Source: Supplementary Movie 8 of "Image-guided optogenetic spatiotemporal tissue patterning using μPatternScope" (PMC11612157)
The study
The authors build a projector system that casts computer-controlled light patterns onto cells under a microscope, and pair it with CHO-K1 ApOpto cells, a hamster ovary line carrying a blue-light gene switch designed to express an active form of caspase-3, a cell-death enzyme.

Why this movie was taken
It records an automated tic-tac-toe game between two computer players on a 2D culture. Nine separate microscope positions, seeded at different densities, are shown as a 3 × 3 grid. In each 5 h turn one position is lit continuously with a blue circle (player A) or cross (player B) pattern (about 260 µW/cm²); the text does not say whether the shape itself or its surroundings are lit. Each player must read the other's move from the images. Only SYTOX Blue, which stains nuclei of dead cells, is shown (cyan on black). Images every 1 h, with a printed clock from 0 to 40 h; 4X objective with 1.5X extra magnification; no scale bar in the frames.

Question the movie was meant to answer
Where and when does dead-cell staining appear at each position, and can the moves be read from it?

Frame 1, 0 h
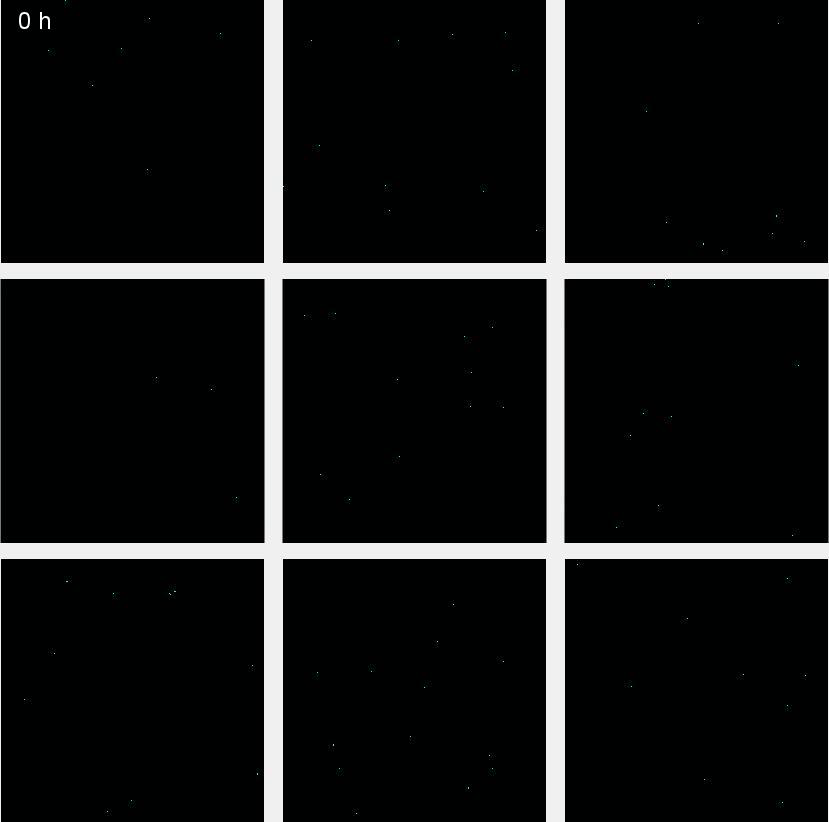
Each of the nine positions holds a sheet of CHO-K1 ApOpto cells, almost all of them invisible here because SYTOX Blue cannot cross an intact plasma membrane and only brightens once it binds DNA in a cell whose membrane has failed. Blue light is meant to switch on an active caspase-3. This executioner protease normally waits as an inactive precursor until upstream death signals cleave it, so supplying the active form should bypass those checkpoints and dismantle the cell from within. The stain reports a late step: the cell must first make the enzyme, cut its substrates and then lose membrane integrity, which in culture usually follows apoptosis because no phagocytes clear the corpses. I therefore expect staining to trail illumination by hours, and the experiment tests whether death stays local enough to spell a circle or cross.

At 0 h the cultures are at baseline. Each position has only about three to a dozen isolated dead nuclei, scattered without any ring or cross, so no move can be read. These are probably cells lost to ordinary turnover or handling. Their small differences in number cannot rank seeding density, since living cells are unseen, and the dark field means few dead cells, not few cells.

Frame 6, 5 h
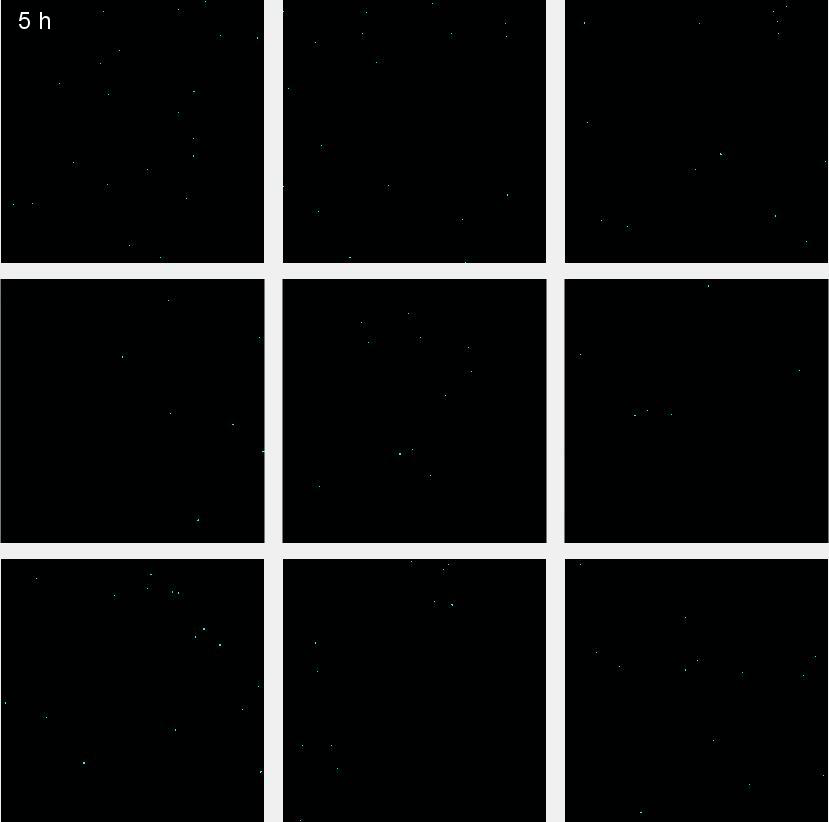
Five hours in, the cultures still show mostly background death, and no circle or cross can be read, although the first turn is now complete: the game's companion projection movie shows light on the top-left culture from 0 to 5 h. Its lit cells have probably been building up caspase-3 and cutting its substrates. SYTOX Blue cannot report that phase, because their membranes still exclude it. In the study's companion gradient culture, cells under continuous light likewise round up by 4 to 5 h, when few nuclei there have stained.

Most positions hold about six to twenty stained nuclei. Roughly three in five stay put from one hour to the next, such as the short row in the middle-right culture, while the rest vanish or turn up elsewhere, as expected if loosely attached dead cells drift away. The count is therefore not a cumulative tally of deaths.

The top-left culture rises most, from about ten nuclei to nearly thirty, doubling in the last hour, but they are scattered. The bottom-left gains a few near its upper right in the last hour; it was dark until now, so those are background. The top-left rise could be the first induced deaths or chance; only continued, patterned accumulation would tell.

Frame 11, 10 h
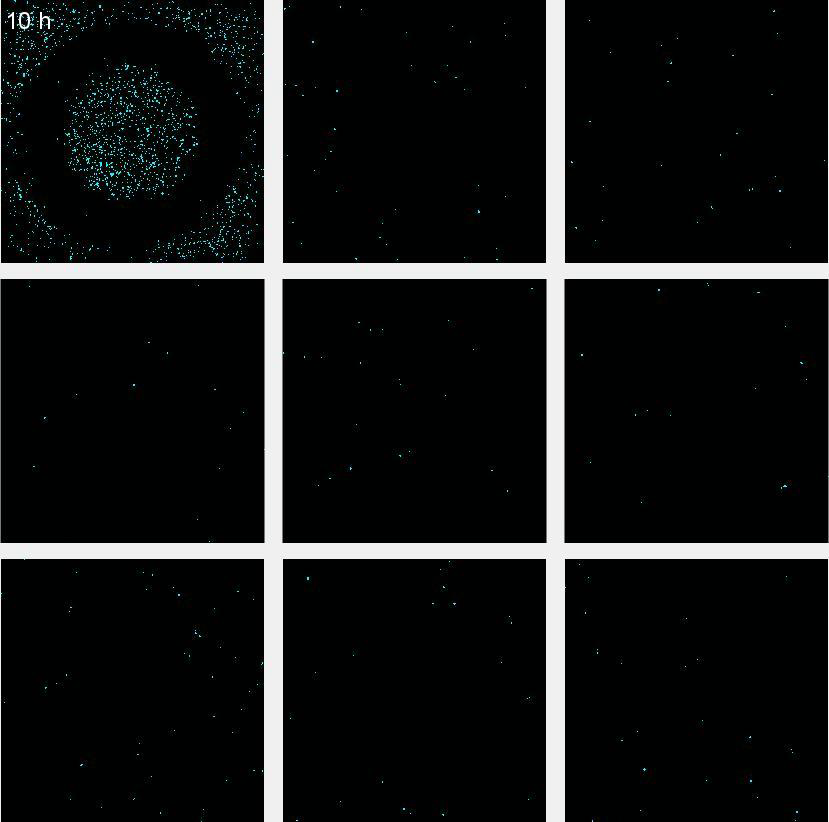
The top-left culture is now dying in a pattern that reads as player A's circle, written by survival: stained nuclei fill a central disc and the corners, while the ring between stays almost free of stain. The game's projection movie shows why: from 0 to 5 h the disc and surroundings were lit and the ring kept dark, although SYTOX Blue alone cannot prove that living cells fill the ring.

Staining appears in the disc at 6 h, reaches the corners by 7 h, then thickens in both through 10 h, when lit ground holds about fifty times the ring's density of dead nuclei. Only about 1% of them were stained at light-off, so nearly all membranes failed in the dark: these cells were already committed, presumably by the caspase-3 they had made. Staggered timing probably reflects differing enzyme levels; the disc's lead fits its stronger light, recorded as about 1.5 times brighter than the surround, though the camera may exaggerate that. The sharp borders argue against death spreading to neighbours.

The scattered rise at 5 h was possibly partly induced death. Elsewhere staining stays sparse. The bottom-left, lit from 5 to 10 h, climbs to about fifty scattered nuclei, but so does the top-middle, unlit until now, so no second move is readable.

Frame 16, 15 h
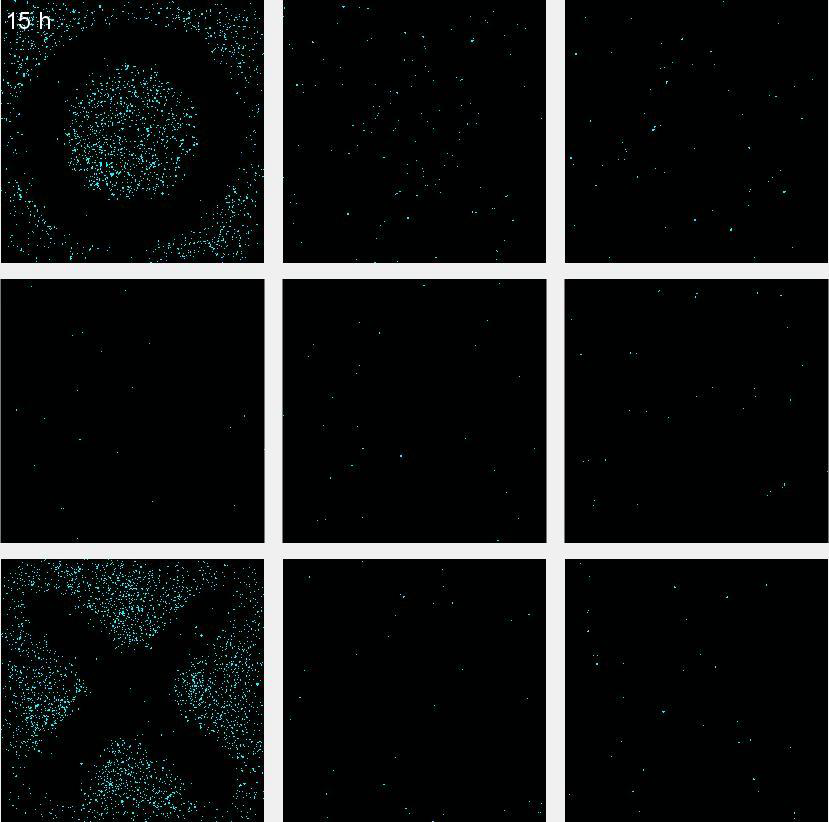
The bottom-left culture now dies in the shape of player B's cross, again written by survival: stained nuclei fill four wedges, while the diagonal arms, kept dark in the projection movie, stay nearly clear. Loose clusters at 11 h become recognisable wedges at 12 h, then thicken through 15 h to about twenty times the arms' density. Light was on from 5 to 10 h, and under 2% of these nuclei were stained when it went off, so this repeats the first move's lag, with membranes failing in the dark in cells already committed, presumably by caspase-3. The small rise there at 10 h barely favoured the lit wedges, so it was mostly background.

The wedges' inner parts stain before their outer margins, in line with projected light that is recorded brighter toward the centre.

The top-middle culture, lit from 10 h until now, more than doubles its dead nuclei in the last hour, from about 55 to 145, loosely gathered centrally and about twice as dense on lit as on dark ground. This is probably a circle's disc starting to die, but it is not yet readable by eye.

The top-left circle is identical in every frame since 10 h while corpses elsewhere shift, so it is a held image and cannot show whether death stopped.

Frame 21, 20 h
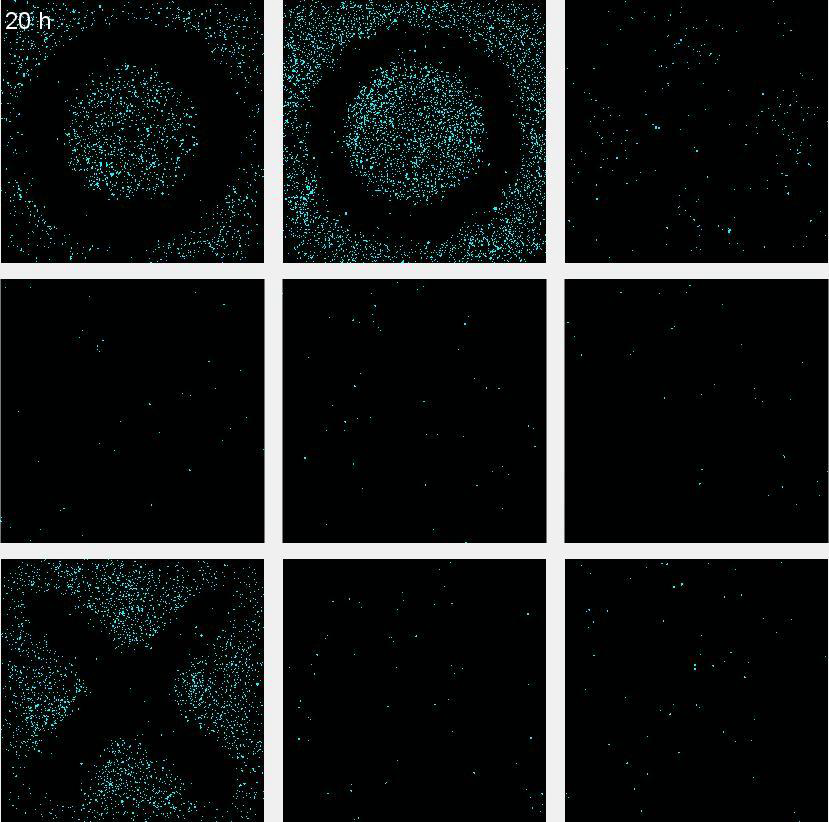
The top-middle culture completes player A's second circle, confirming that its central gathering at 15 h was induced death. Stained nuclei outline the disc at 16 h, with only sparser outer staining. The surround is clear by 17 h, and both regions fill through 20 h, the disc leading, while the ring stays nearly empty. Light was on from 10 to 15 h, and only about 3% of these nuclei were stained at light-off, so membranes again failed mostly in the dark. Dead nuclei are about twice as dense as in the first circle at the same stage, probably from a denser culture, although a larger dying fraction would look similar.

The top-right culture begins a fourth move: in the last hour, new dead nuclei gather in four loose groups around a sparser centre, weakest at the bottom and about four times denser than on the dark diagonals, where the inner wedges of player B's cross should be. It has been lit since 15 h, and this repeats the centre-first order, but the excess emerges 4 to 5 h after light-on, sooner than the 6 h or so of the first two moves.

The unpatterned cultures show only scattered background death. The finished top-left and bottom-left patterns are unchanged held images, so they say nothing about later survival.

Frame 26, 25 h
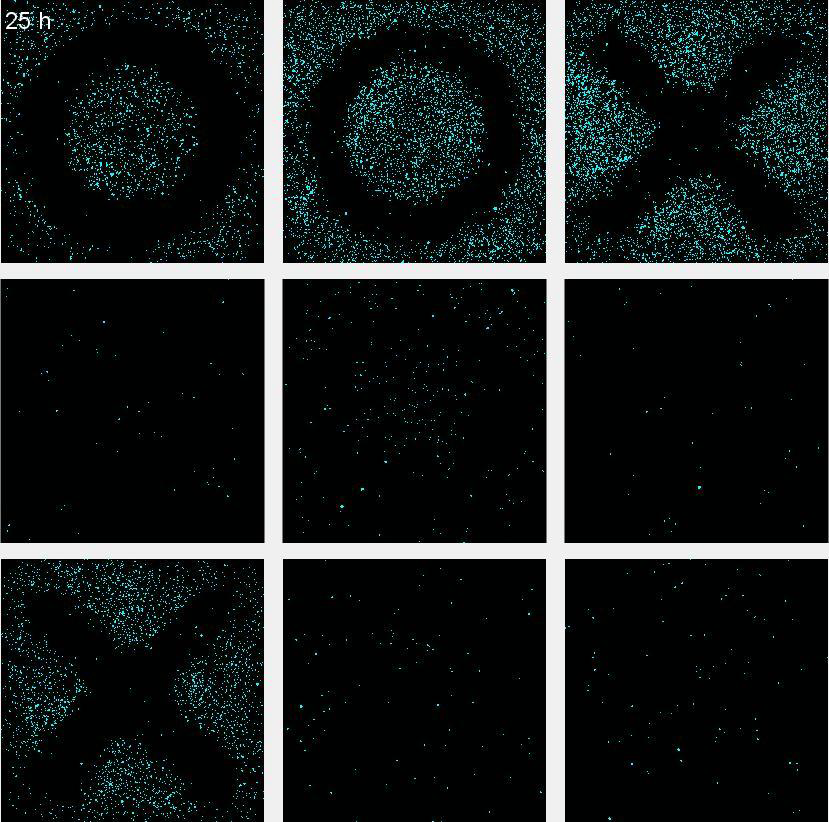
The top-right culture completes player B's second cross, confirming that the four loose groups at 20 h were induced death. Wedges are recognisable by 21 h and thicken each hour, reaching their outer margins around 23 h, while the diagonal arms stay nearly clear. Light was on from 15 to 20 h, and about 7% of these nuclei were stained at light-off, so most membranes again failed in the dark. The left wedge ends densest although the top one received slightly more light, so local cell density probably contributes.

The centre culture begins player A's third circle: after a slight scattered rise by 24 h, about two hundred new dead nuclei appear by 25 h in a central disc, with some toward the upper corners. They are already over four times denser on lit than on dark ground. A circle here blocks B's diagonal. Light came on here at 20 h, just as B's cross first showed as four sparse groups, so the choice relied on that early staining or was made without reading it.

The remaining unplayed cultures stay unpatterned, each with roughly fifty to a hundred scattered dead nuclei.

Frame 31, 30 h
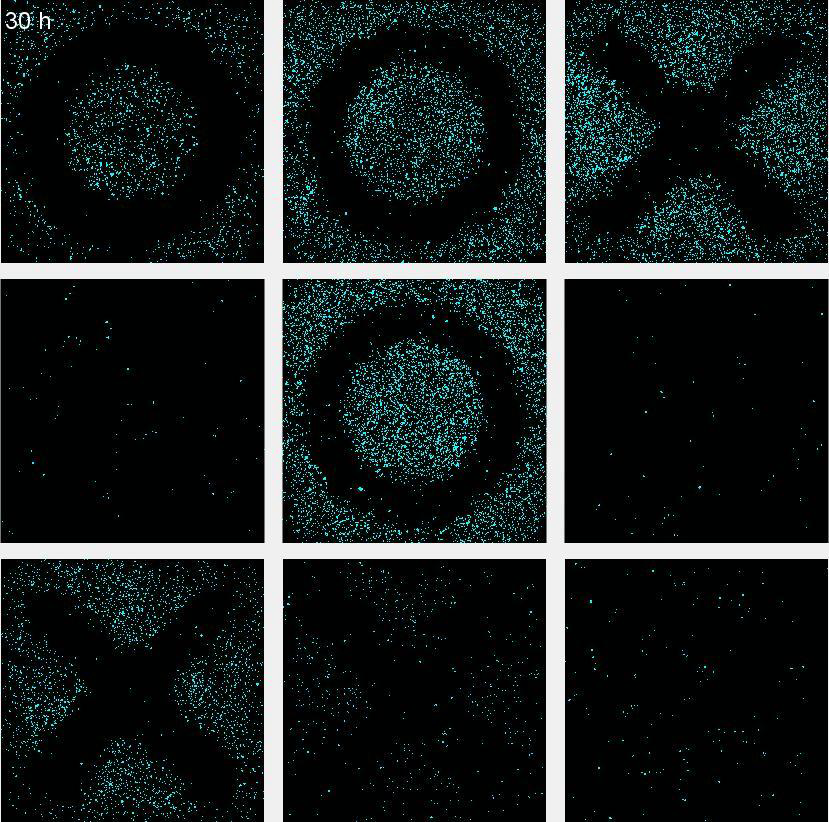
The centre culture completes player A's third circle, confirming that the sparse disc at 25 h was induced death. The ring is readable by 26 h and the shape barely changes afterwards: more nuclei stain within the same disc and surround through 30 h, the upper surround ahead of the lower. The pattern grows because more cells lose membrane integrity and crowd the same ground; single nuclei look much alike from the start, so the movie does not show how fast SYTOX Blue fills each one. Light was on from 20 to 25 h, and only about 9% of these nuclei were stained at light-off, so the caspase-3 already made presumably carried the rest to rupture in the dark. The ring holds only scattered dead nuclei despite dense death on both sides, again arguing against spreading.

The bottom-middle culture, lit since 25 h, starts player B's third cross: after a slight gathering at 29 h, strongest above and to the right, its nuclei form four loose groups at 30 h, weakest at the bottom and already about five times denser than on the dark diagonals. This blocks A's middle column but leaves A's diagonal open through the bottom-right, which still shows only scattered background death, now nearly two hundred nuclei.

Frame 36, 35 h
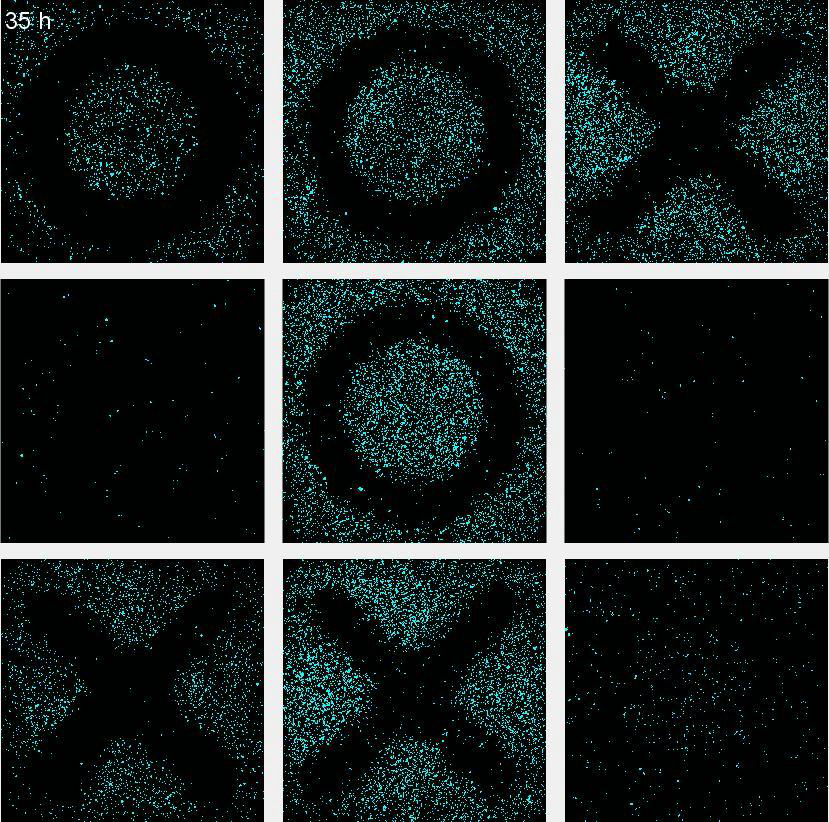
The bottom-middle culture completes player B's third cross. Four wedges are recognisable by 31 h and fill each hour through 35 h, the bottom one lagging and the left ending densest, as in the top-right cross. Light was on from 25 to 30 h. About 18% of these nuclei were already stained at light-off, far more than the 1 to 3% of the first three moves, though most membranes still failed in the dark. The arms gain scattered dead nuclei, most obviously toward the lower right, but stay far sparser than the wedges, so death remains largely confined.

Later-played cultures thus cross into visible death sooner after light-on, about 4 h here against 6 h in the first, and their dead nuclei cover more ground at the same stage. Besides seeding, unlit cells probably kept dividing while waiting, leaving more to kill. Because every pattern is still filling when its image is held, denser may partly mean further along; this stain cannot separate these.

The bottom-right culture, lit since 30 h, begins to die: its scattered nuclei rise gently to about 330 at 34 h, then double by 35 h, loosely concentrated centrally, with others toward the edges. This is probably the disc and surround of A's fourth circle, which would complete the diagonal, but no ring is clear yet. The two middle-row side cultures stay unpatterned, with about a hundred scattered dead nuclei each.

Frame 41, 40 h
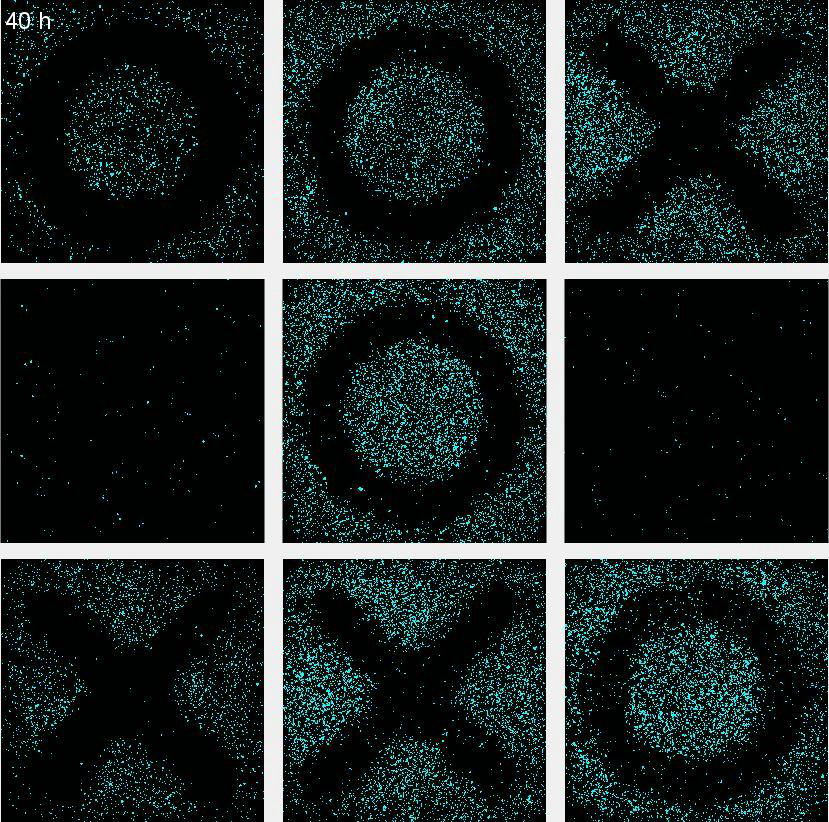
The bottom-right culture completes player A's fourth circle, confirming that the scattered rise at 35 h included induced deaths. The disc emerges at 36 h, the ring is readable by 37 h, and dead nuclei multiply in disc and surround through 40 h, the disc staying ahead. Light was on from 30 to 35 h, so these cells again mostly lost membrane integrity in the dark, presumably carried by caspase-3 already made. This ring is the least clean: it held about fifty dead nuclei before any light, against one in the first circle, and gains nearly three hundred more. That outpaces the unlit cultures, so stray light, drifting corpses or death near the border probably adds to background, but the lit ground remains about ten times more covered.

A's circles now fill the diagonal from top-left through centre, winning the game. All seven moves became readable, about 5 to 7 h after light-on and sooner in later turns than in the first two.

The two unplayed middle-row cultures never form a pattern, so time in culture, dye and hourly imaging do not explain the patterned killing. Their scattered dead nuclei have nevertheless climbed from about five and eleven to about 145 each. Finished patterns are held images, leaving long-term survival of dark regions untested.

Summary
CHO-K1 ApOpto cells convert blue light into a local death order: light is designed to switch on active caspase-3, which dismantles the cell until its membrane fails and SYTOX Blue reaches the DNA. At 0 h the cultures show only scattered background death. Seven then die in turn: top-left circle (6–10 h), bottom-left cross (11–15 h), top-middle circle (15–20 h), top-right cross (20–25 h), centre circle (25–30 h), bottom-middle cross (30–35 h) and bottom-right circle (35–40 h). Each symbol is a nearly unstained region between fields of dead nuclei; the game's companion projection movie shows that its surroundings were lit for 5 h and the symbol kept dark. Staining became apparent about 4–6 h after light-on and mostly accumulated in the dark, as expected if caspase-3 already made carries cells to rupture. The two middle-row side cultures were never lit or patterned, though their background death rose from about 5 and 11 nuclei to about 145 each. A's circles fill the diagonal and win.

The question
The movie answers where and when staining appears clearly. Dead nuclei fill a central disc and outer surround for circles, or four wedges for crosses, one culture per turn. Each finished pattern is then a held image from 5 h after its light-off. All seven moves become readable, about 5–7 h after light-on and sooner in later turns. Whether each player could read the previous move before replying is only partly answered, because each reply's light came on as the previous turn ended. At that moment the first two moves showed no clear pattern; the third was about twice as dense on lit as on dark ground, and the fourth to sixth about four to five times. The legal, blocking sequence fits successful reading, but the players' decisions are not shown.

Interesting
1. Cells appear committed to die before the light ends: only about 1–3% of the final dead nuclei were stained at light-off in the first three moves, and 18% in the sixth. Confidence is good that membranes fail in the dark, lower on when commitment occurs. Shorter pulses, with a caspase-3 activity reporter or caspase inhibitor added at light-off, would locate it.

2. Death starts sooner in cultures played later, about 4 h after light-on in the sixth and seventh moves against 6 h in the first two, and covers more ground at the same stage. The study's tie game, which lit the positions in another order, also shows far more staining at light-off in later turns (119 nuclei in the first, 800–1,100 from the fourth on), which favours culture age over position. Denser cultures, cells primed by rising background stress or slow leak of the switch are possible reasons; confidence is moderate for the trend, low for the cause. Counting all nuclei with a live-cell stain, and lighting cultures of different density at the same age, would separate them.

3. Inner regions stain before outer ones in all seven patterns, the second circle included. Projected light is recorded about 1.5 times brighter toward the centre, and in the companion gradient culture death starts and stays densest at one end of the light gradient, so faster caspase-3 build-up under stronger light is a reasonable guess. Local density also matters, since the densest wedge is not always the brightest lit. Varying the dose over an even field would test this.

